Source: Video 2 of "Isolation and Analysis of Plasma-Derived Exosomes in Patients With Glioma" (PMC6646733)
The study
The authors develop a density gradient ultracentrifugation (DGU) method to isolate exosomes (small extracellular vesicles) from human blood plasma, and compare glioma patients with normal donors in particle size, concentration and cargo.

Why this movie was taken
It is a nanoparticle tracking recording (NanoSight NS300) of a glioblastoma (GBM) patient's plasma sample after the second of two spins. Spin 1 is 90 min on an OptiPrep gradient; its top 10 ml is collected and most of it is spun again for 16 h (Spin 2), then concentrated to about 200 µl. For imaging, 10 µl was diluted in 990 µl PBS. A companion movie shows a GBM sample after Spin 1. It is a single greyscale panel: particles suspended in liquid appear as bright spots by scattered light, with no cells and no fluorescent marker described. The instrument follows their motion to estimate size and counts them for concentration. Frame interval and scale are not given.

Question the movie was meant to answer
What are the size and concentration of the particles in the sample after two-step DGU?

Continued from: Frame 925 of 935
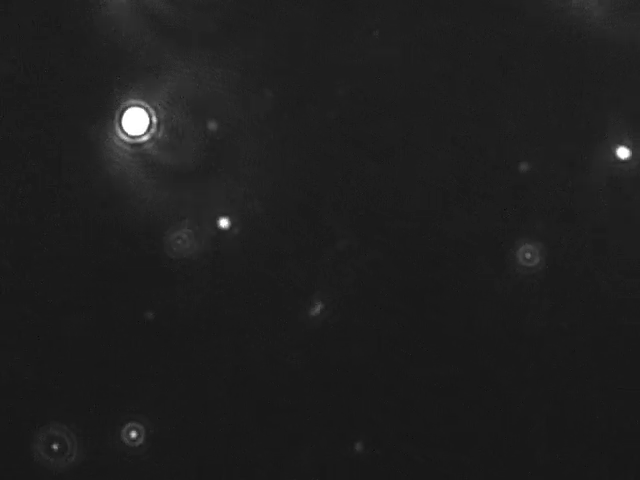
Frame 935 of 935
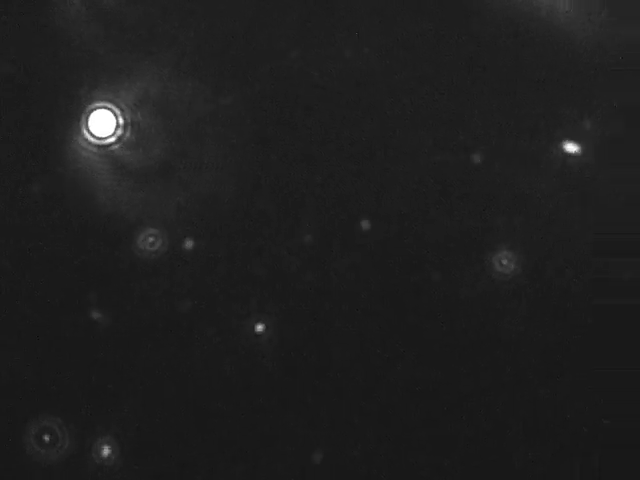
The flow still carries the suspension onward, and the sideways motion again looks mostly individual. Early on, a few mid-field and lower particles, including two ringed ones, shift across the stream in the same direction, but the saturated scatterer, the lowest wide-ringed particle and several faint ones nearly hold their lines. Local cross-flow at some depths could contribute, yet chance agreement of a few Brownian steps is enough. They then diverge: the two ringed ones turn back, while the bright ringed one near the lower edge keeps going, better evidence for independent Brownian steps. The lowest wide-ringed particle barely advances, again fitting slow liquid near a wall.

The small bright particle below the saturated scatterer dims, almost vanishes and partly recovers while its ringed neighbour gains contrast, so each particle's depth or orientation probably matters. One faint particle is lost and another emerges in mid-field, which would break tracks and shift counts. A two-lobed particle becomes compact and round, fitting blended steps or a turning doublet.

Strong scatterers therefore persist to the end beside faint, possibly exosome-sized particles; size and concentration require drift-corrected tracking over many fields.

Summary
Plasma exosomes and other small particles are moved by water collisions (diffusion, faster for smaller particles) and by liquid flow. No cell acts here, and times are frame numbers because the interval is unknown. From frame 1 to 935, flow carries nearly all particles the same way, at speeds differing several-fold, consistent with shear between chamber walls. Between frames 139 and 257 the population is almost wholly replaced; particle-rich and nearly empty stretches then alternate. On top of this, each particle takes its own sideways steps. Those of different particles are almost uncorrelated (about 0.06), so they are mainly diffusion; at 925–935 a few agree in direction, which chance can explain.

Saturated scatterers recur from frame 1 to 935. Two merge optically by 451 and leave without clearly separating, so aggregation is unresolved; several other close passes separate. One intense scatterer, at 773–783, shrinks and nearly vanishes by 831, and another fades mid-field at 623–629, more likely by leaving the light or focus than by rupture. An even larger glare source crosses at about 807–911.

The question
The movie answers this partly. Each image shows about 13 unsaturated particles on average (range 7–21) plus a few saturated ones. A published guide equates 20–60 particles per field with roughly 2–10 × 10^8 per ml (PMC3760643), so I would guess 1–2 × 10^8 per ml as imaged, about 10^10 per ml before the 100-fold dilution. Glare, fading, rings and flow make that rough. Diameter cannot be given without scale and frame interval, but relative wander can be compared. Step for step, tracked ringed, compact and faint particles wander sideways about equally, and round saturated discs about 20 percent less. The trackable saturated ones are thus probably less than twice as wide, and brightness or ring width cannot replace tracking.

The companion Spin 1 movie, analysed the same way, holds three to eight times more unsaturated particles but a similar number of saturated ones, and its particles take sideways steps about 15 percent larger. This agrees with the authors' statement that two-step particles are fewer and larger: the second spin mainly loses small, faint particles, while strong scatterers persist. The Spin 1 background is brighter, so camera settings may differ, and crowding may inflate its steps. Without donor movies, a glioma effect cannot be judged. Scattering cannot tell vesicles from lipoproteins, which outnumber them in plasma (PMC10366660).

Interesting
First, strong scatterers are about as frequent after Spin 2 as after Spin 1, although faint ones drop. They could be large vesicles, aggregates, large lipoproteins or debris. I am confident they persist but unsure what they are. Compare a PBS blank, detergent-treated and filtered samples, then use electron microscopy and apoB staining.

Second, the pair merging at 451–471 and the lopsided glare that changes shape at 405–425 suggest that some material clusters, perhaps during the long spin or in PBS. In other vesicle preparations, trehalose in PBS reduced aggregation (PMC5099918). Confidence is low, because overlap in depth or interference could look alike. Cryo-EM, and stopped-flow tracking of pelleted versus unpelleted vesicles in PBS with and without albumin or trehalose, would test it.

Third, brightness does not follow wander: faint and bright particles step almost equally far. Depth in the beam probably sets much of the brightness, but some particles could have a high refractive index, as lipoproteins do. Confidence is moderate, because the fastest small particles are easily lost from tracks. Plot calibrated scattering against drift-corrected diameter, with fluorescent CD9, CD63 or CD81 to mark vesicles.

